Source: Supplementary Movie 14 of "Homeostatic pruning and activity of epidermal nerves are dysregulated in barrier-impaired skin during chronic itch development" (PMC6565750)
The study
The authors film sensory nerve endings in the epidermis of living, anaesthetised mice and compare normal skin with skin whose barrier is impaired, in connection with chronic itch. Spade mice carry a point mutation in Jak1 that impairs the epidermal barrier; they later develop dermatitis.

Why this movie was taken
It is part of the calcium imaging of epidermal nerves. Left, control; right, Spade, score 0 (ear without visible scratch lesions; the text puts these Spade mice at over 8 weeks old). Nav1.8-Cre drives both markers in sensory neurons: tdTomato (red) shows the nerve fibres, GCaMP3 (green) is a calcium sensor, brighter when calcium rises; red and green together look orange to yellow. Upper panels are side views with the skin surface at the top; lower panels show the same volumes in the plane of the skin. Intravital multiphoton stacks, projection depth 11 µm (control) and 75 µm (Spade), about 90 s apart according to the methods; printed clock (h:mm:ss) 0:00:00 to 1:30:00. Scale bars 20 µm.

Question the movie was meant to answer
How does the calcium signal in epidermal nerve fibres compare between control and Spade skin, in level, depth and over time?

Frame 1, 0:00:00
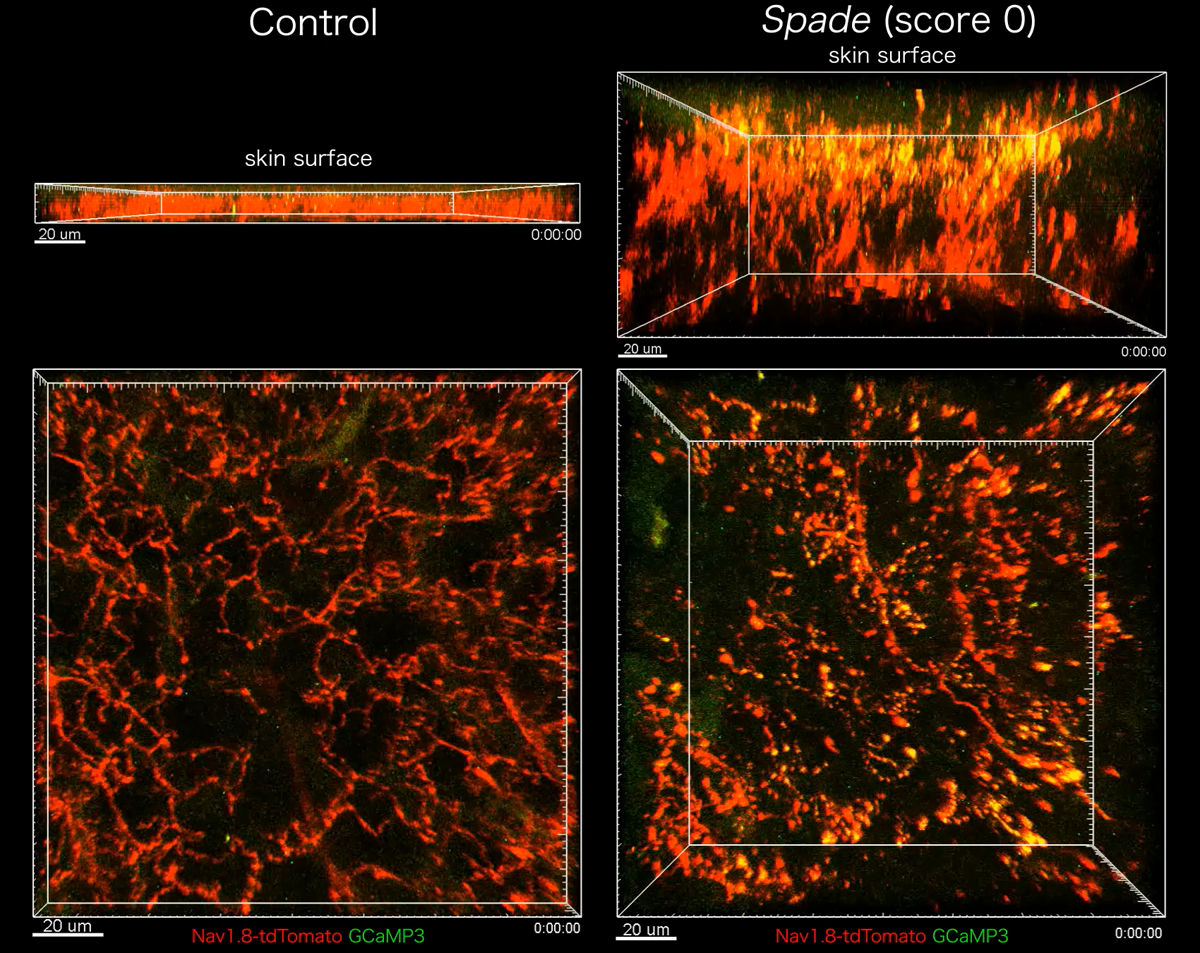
Nav1.8-positive sensory neurons, mostly nociceptors and itch-sensing cells with bodies in distant ganglia, send free endings among the unlabelled keratinocytes of the epidermis. In normal skin, these endings are known to stay largely beneath the granular-layer tight junctions, which shield them from outside stimuli. When they are excited, calcium enters through sensory and voltage-gated channels, and GCaMP3 brightens. The experiment asks whether a weakened barrier, here from mutant Jak1, leaves the endings active before scratch lesions appear.

In control skin, fine branched fibres weave a network within a thin 11 µm volume. They show almost purely tdTomato, so calcium is low along nearly all of them. In Spade skin, fibres occupy a much deeper volume, probably reflecting a thickened epidermis. Many climb toward the surface and appear as dots in the plane of the skin, while others form rows of separate beads, which could be thin varicose endings or fibres breaking into fragments. Their upper portions carry strong GCaMP3 signal, while deeper portions and the long trunk remain mostly tdTomato, suggesting that calcium is raised preferentially near the surface. Green light lost to scattering could exaggerate this gradient, but would not explain why the shallow control fibres are dim. One time point cannot tell sustained elevation from a brief burst, nor show what triggers it.

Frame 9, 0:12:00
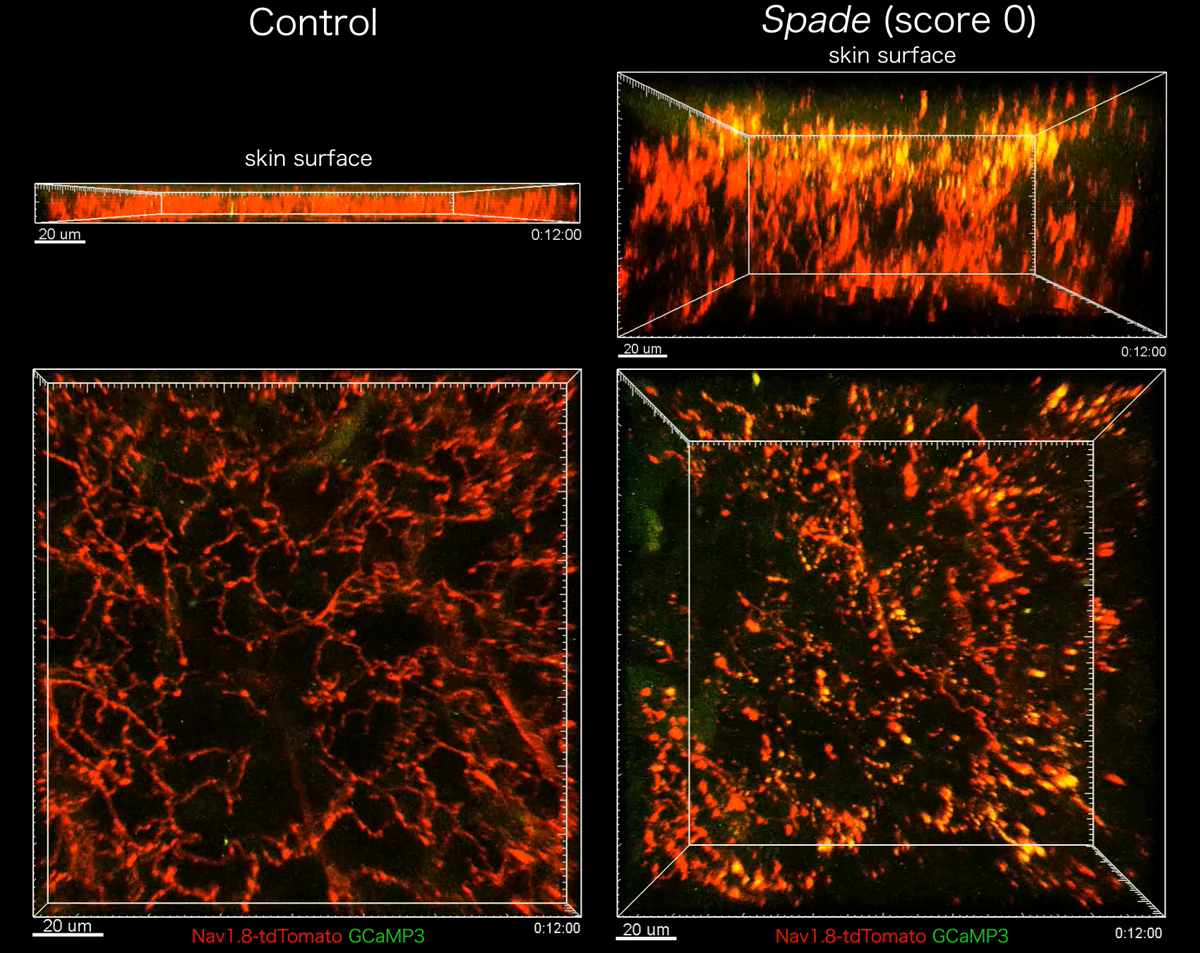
The superficial endings in Spade skin hold raised GCaMP3 signal for the whole 12 minutes, which argues against the brief burst left open earlier. The same clusters, beside the trunk and farther along its course, stay bright, and the gradient toward the surface persists. GCaMP3 fades in under a second once calcium falls in other excitable cells [PMC4630588], so these sites are probably either firing repeatedly or holding a steady calcium load. Stacks about 90 s apart cannot separate the two, and locally higher sensor content is not excluded. Control fibres remain dominated by tdTomato, with no spreading calcium rise.

A beaded arc beyond the lower end of the trunk separates into shorter bead rows, which remain in place and stay GCaMP3-rich. The study's Supplementary Movie 15 labels this arc as fragmented nerve fibres, so part of the lasting calcium signal may come from detached pieces that can no longer pump calcium out, rather than from excited living endings. In injured sensory axons in culture, calcium also rises before fragmentation [PMC8973397]. The trunk's smooth distal stretch becomes more wavy. Both fields lose a little tdTomato signal, by about a tenth, so modest dimming of thin fibres is not specific to Spade skin.

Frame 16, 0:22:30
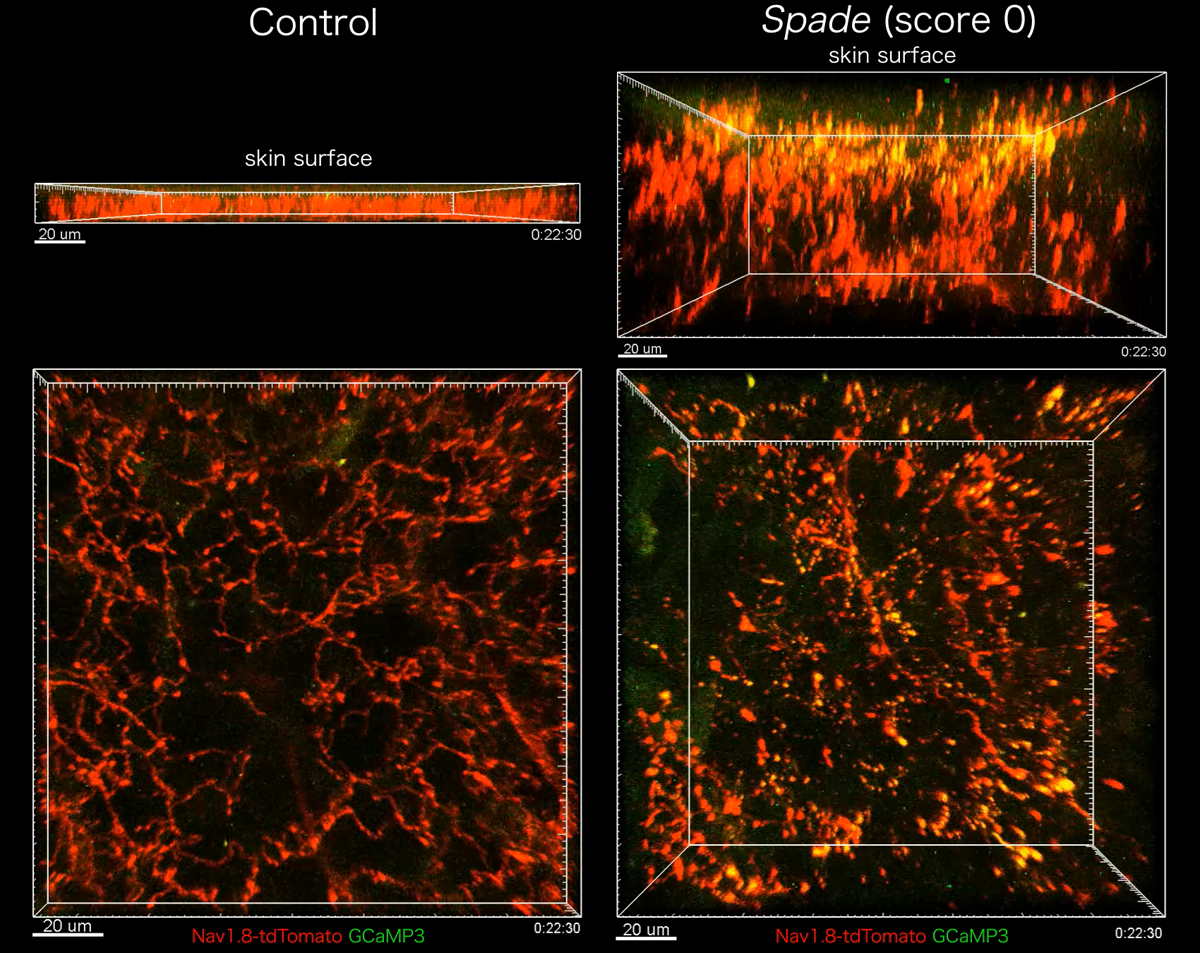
One Spade nerve branch now shows a brief calcium rise on top of the steady superficial signal. The outer tip of the side branch that joins the upper trunk gains about 40% in GCaMP3 at 0:13:30 to 0:15:00 and is back at its earlier level by 0:16:30, while its tdTomato does not change, so this is probably calcium rather than movement. A spot where the branch meets the trunk then brightens in the same way by 0:22:30. The rises stay local: the trunk below does not follow, so no signal is seen passing into the main fibre, although a spike lasting less than a stack would be missed.

The most superficial endings keep their GCaMP3-rich band and many of the same clusters beside the trunk. This steady signal at fixed sites could be a lasting local drive, such as keratinocyte signals or irritants crossing a weak barrier, or calcium trapped in fragments; the flickering branch behaves more like a living, excitable ending. Control fibres keep low calcium; one bright speck beside a diffuse, probably autofluorescent patch is too isolated to call a nerve response.

The Spade arbor thins at middle depth, and the trunk loses a visible link to its distal stretch. Control fibres fade too, so retraction is not established.

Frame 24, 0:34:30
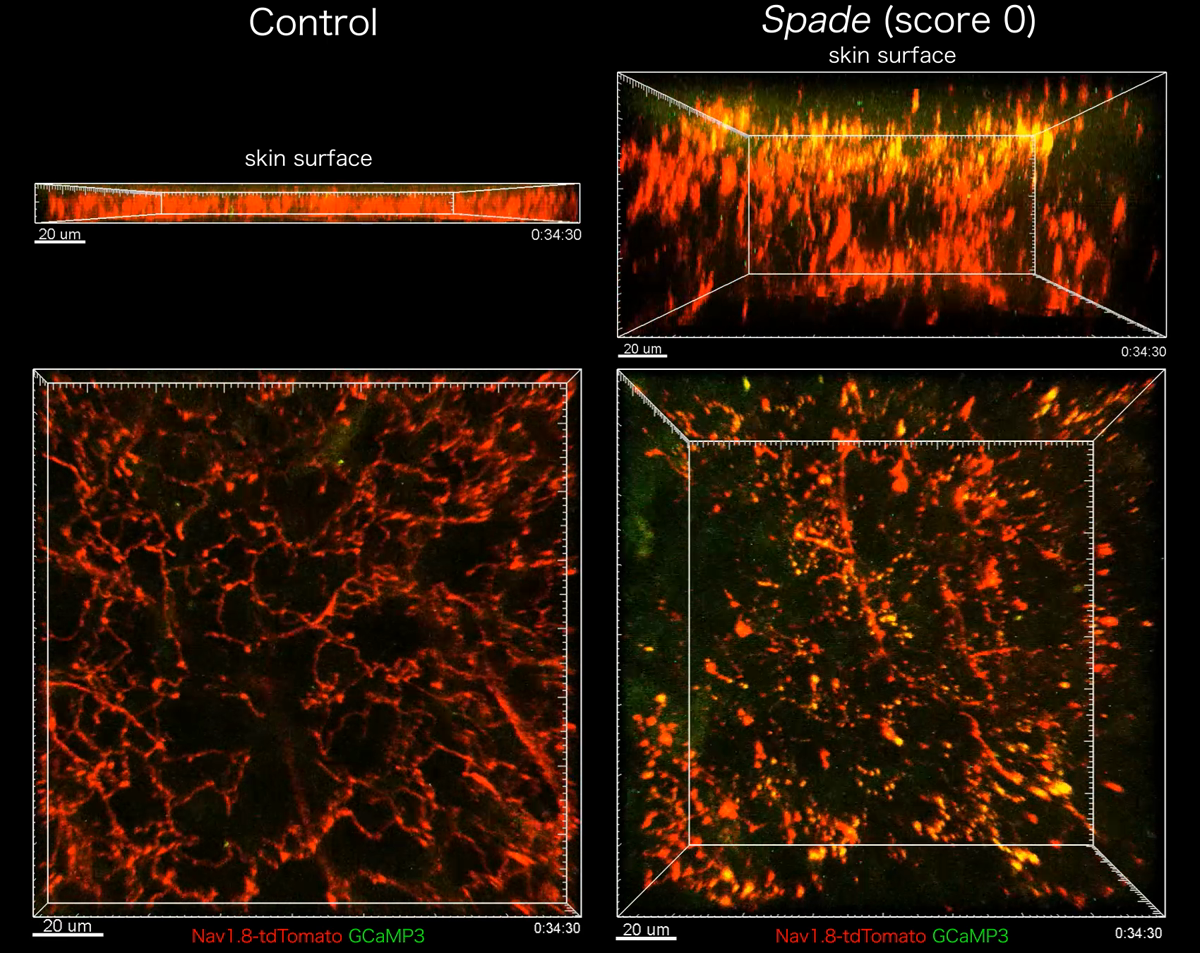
The same Spade side branch is excited again. The spot at its junction with the trunk is still bright at 0:24:00 and has dropped back by 0:25:30, and at 0:33:00 to 0:34:30 GCaMP3 rises once more, at the branch tip and partly along its length, with no change in tdTomato. Repetition in one continuous branch favours renewed calcium entry over a single injury, while the trunk below stays at its usual low level. A repeated local trigger or an unstable ending that generates its own calcium cycles would both fit.

Elsewhere the superficial Spade endings keep their GCaMP3-rich band for more than 34 minutes, and bright clusters remain at many of the same sites, with the deeper shafts mostly tdTomato. These steady sites behave differently from the pulsing branch, so one mechanism need not explain both.

The fine beads beside the upper trunk become sparser, while the trunk itself stands out more clearly. Some beads may be fragments being cleared or terminals that are remodelling. Control skin also loses tdTomato signal with calcium still low, so general dimming contributes. The deep Spade fibres stay at the same depth, which makes a large focus shift unlikely.

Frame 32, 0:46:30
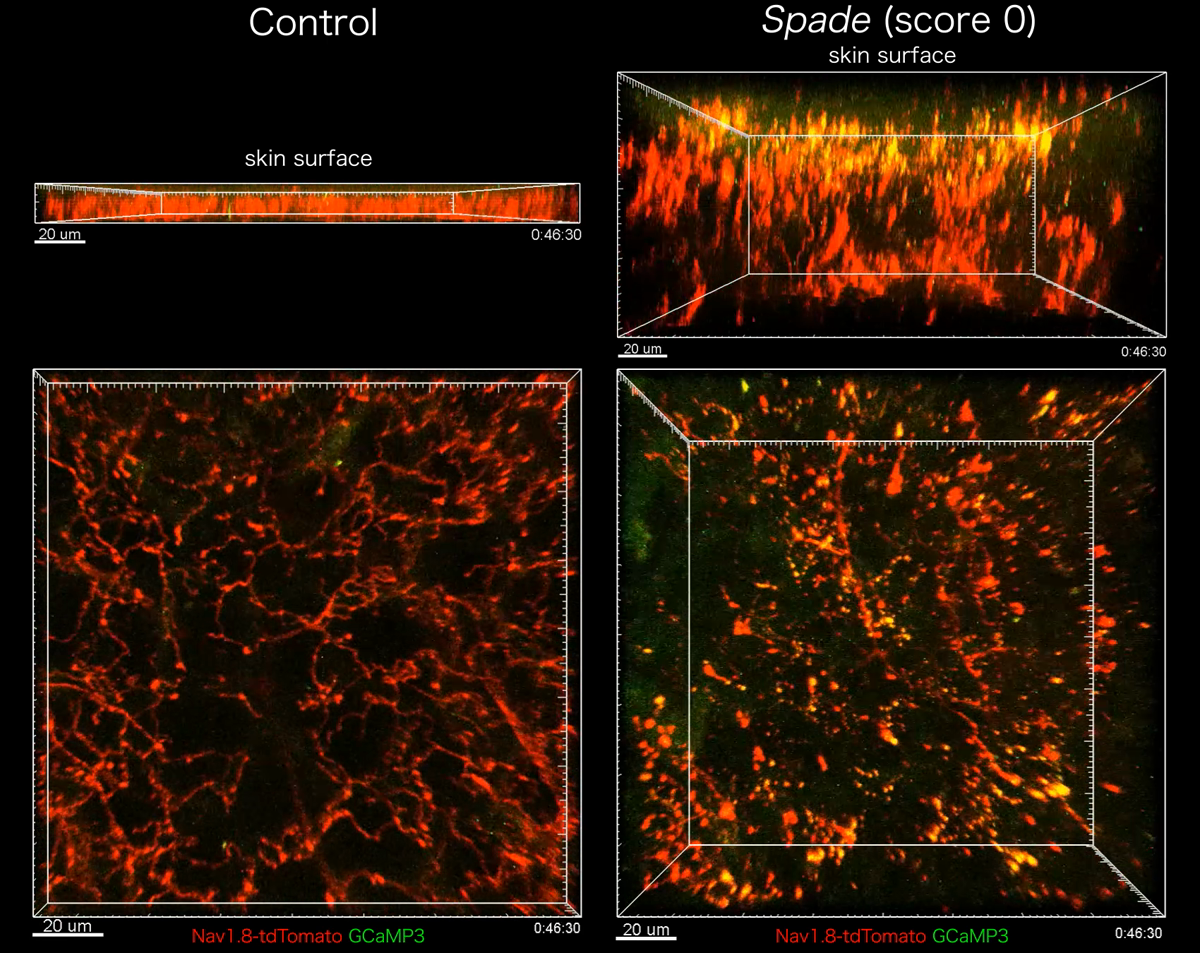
Calcium in the Spade side branch keeps pulsing. Its GCaMP3 drops back after 0:34:30, peaks at the tip at 0:37:30 and more strongly at 0:42:00, and falls within a stack each time. At 0:46:30 a different part lights up, midway along the branch rather than at the tip. The site that rises can therefore move within one branch, which suggests several places where calcium can enter or be released, rather than one fixed bead or an imaging spot. The branch stays a continuous fibre through these pulses, and no matching rise is seen in the trunk below it.

Superficial endings elsewhere hold their GCaMP3-rich band for more than 46 minutes, half the recording, and deeper shafts still show mainly tdTomato. Ion channels that desensitise would normally let calcium recover under a constant stimulus, so the drive at these steady sites is renewed, or these terminals or fragments clear calcium poorly. The movie cannot tell which.

Control endings keep their low calcium and the same branching pattern, with no pulses like those of the Spade branch. In Spade skin the long fibre beyond the trunk loses continuity; with both fields dimming, this does not establish pruning.

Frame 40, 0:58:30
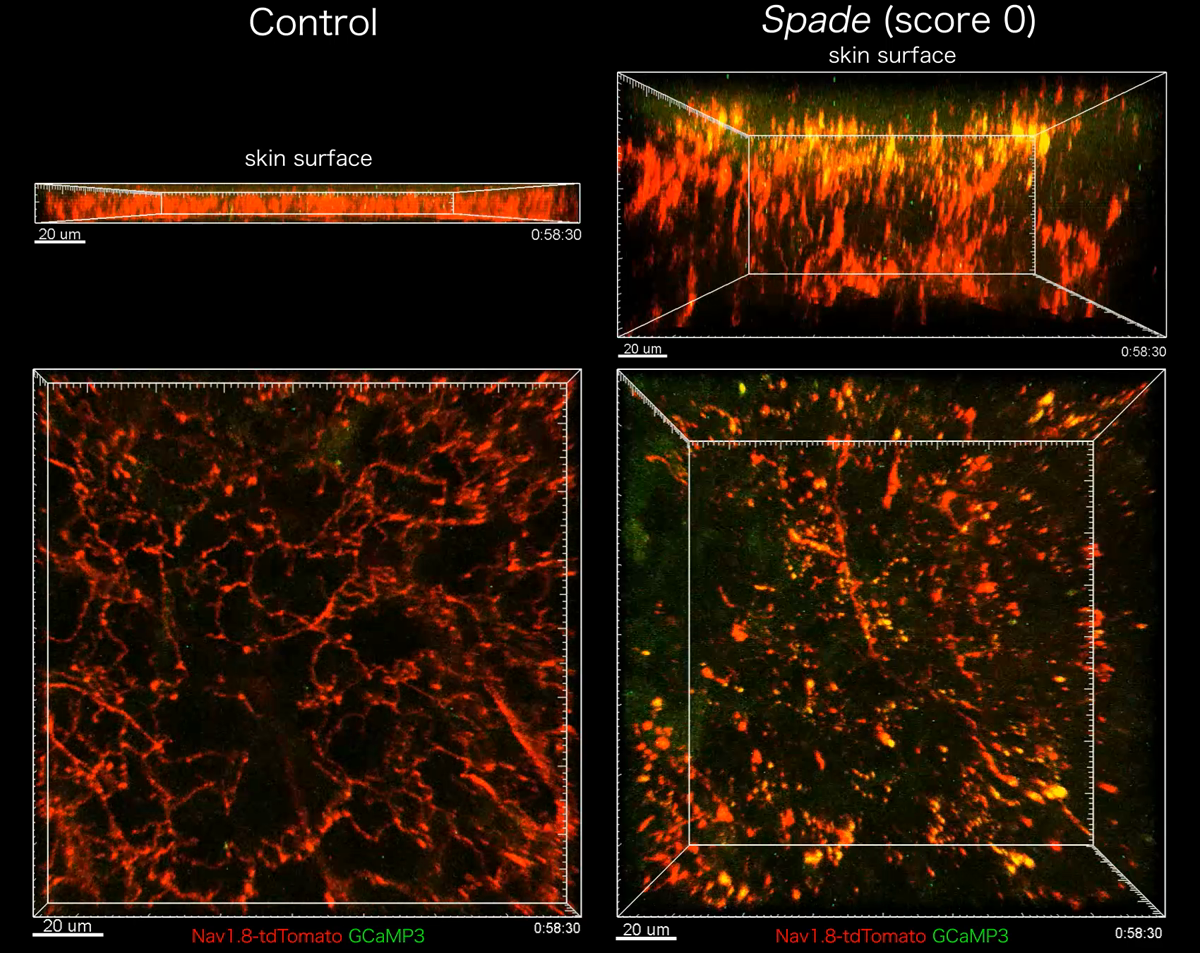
The Spade side branch pulses again, weakly at 0:49:30 and then strongly at 0:54:00, when GCaMP3 at its tip is about 1.6 times the level in the next stack, and moderately at 0:58:30. Pulses a few minutes apart, each mostly gone by the next stack, describe an oscillating ending; the study's Supplementary Movie 15 shows the same branch and calls it a calcium oscillation. Because sampling is every 90 s, faster cycles would be missed and the true period is unknown.

Other superficial Spade endings have held raised signal for almost an hour, with the GCaMP3-rich band close to the surface and deeper shafts mostly tdTomato. Low calcium across the control network over the same hour argues that imaging alone does not excite these nerves.

Spade fibres on the other side of the trunk change shape without a clear calcium change. A compact clump gradually opens into a loop, and a thick neighbouring process becomes longer and slimmer. Nearby fibres keep their places and the deep layer stays at the same depth, so local bending or extension among moving keratinocytes is more likely than a shift of the whole tissue, though loss of overlying bright beads could also expose the loop.

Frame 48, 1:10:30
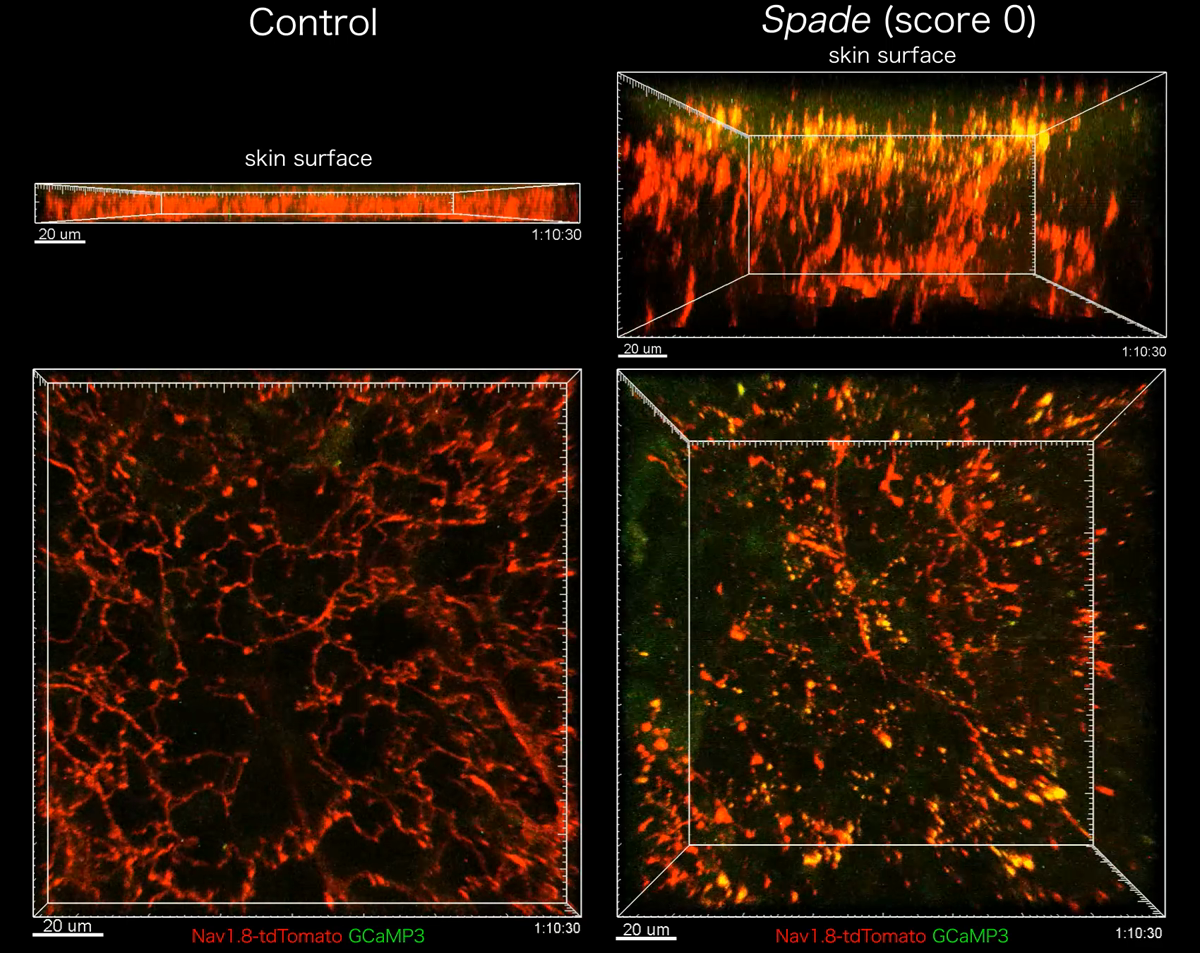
The Spade side branch fires a larger calcium pulse at 1:04:30. GCaMP3 rises by about half at the tip and by over a third along the visible branch toward the trunk, then falls back by 1:06:00. Earlier pulses were mostly at the tip, so this one spreads farther, yet the trunk below shows no rise. The branch appears to lie just beneath the GCaMP3-rich band, so pulsing calcium is not limited to the outermost tips.

Other superficial endings still hold raised signal after 70 minutes, and the deepest fibres stay mainly tdTomato. Control fibres keep their network and low calcium.

The loop on the other side of the trunk gives way to a long, branching fibre, while the neighbouring slim process shortens and develops a hooked, forked end. The hook forms while nearby fibres hold their places, so a terminal is probably bending or remodelling among keratinocytes. The trunk again connects with its distal fibre, so the earlier gap was not a lasting loss. Middle depths are sparser, but the deep layer covers about the same area at the same depth, so it stands out because fibres above it fade, not because new nerves have entered the volume. No clear calcium change accompanies these shape changes.

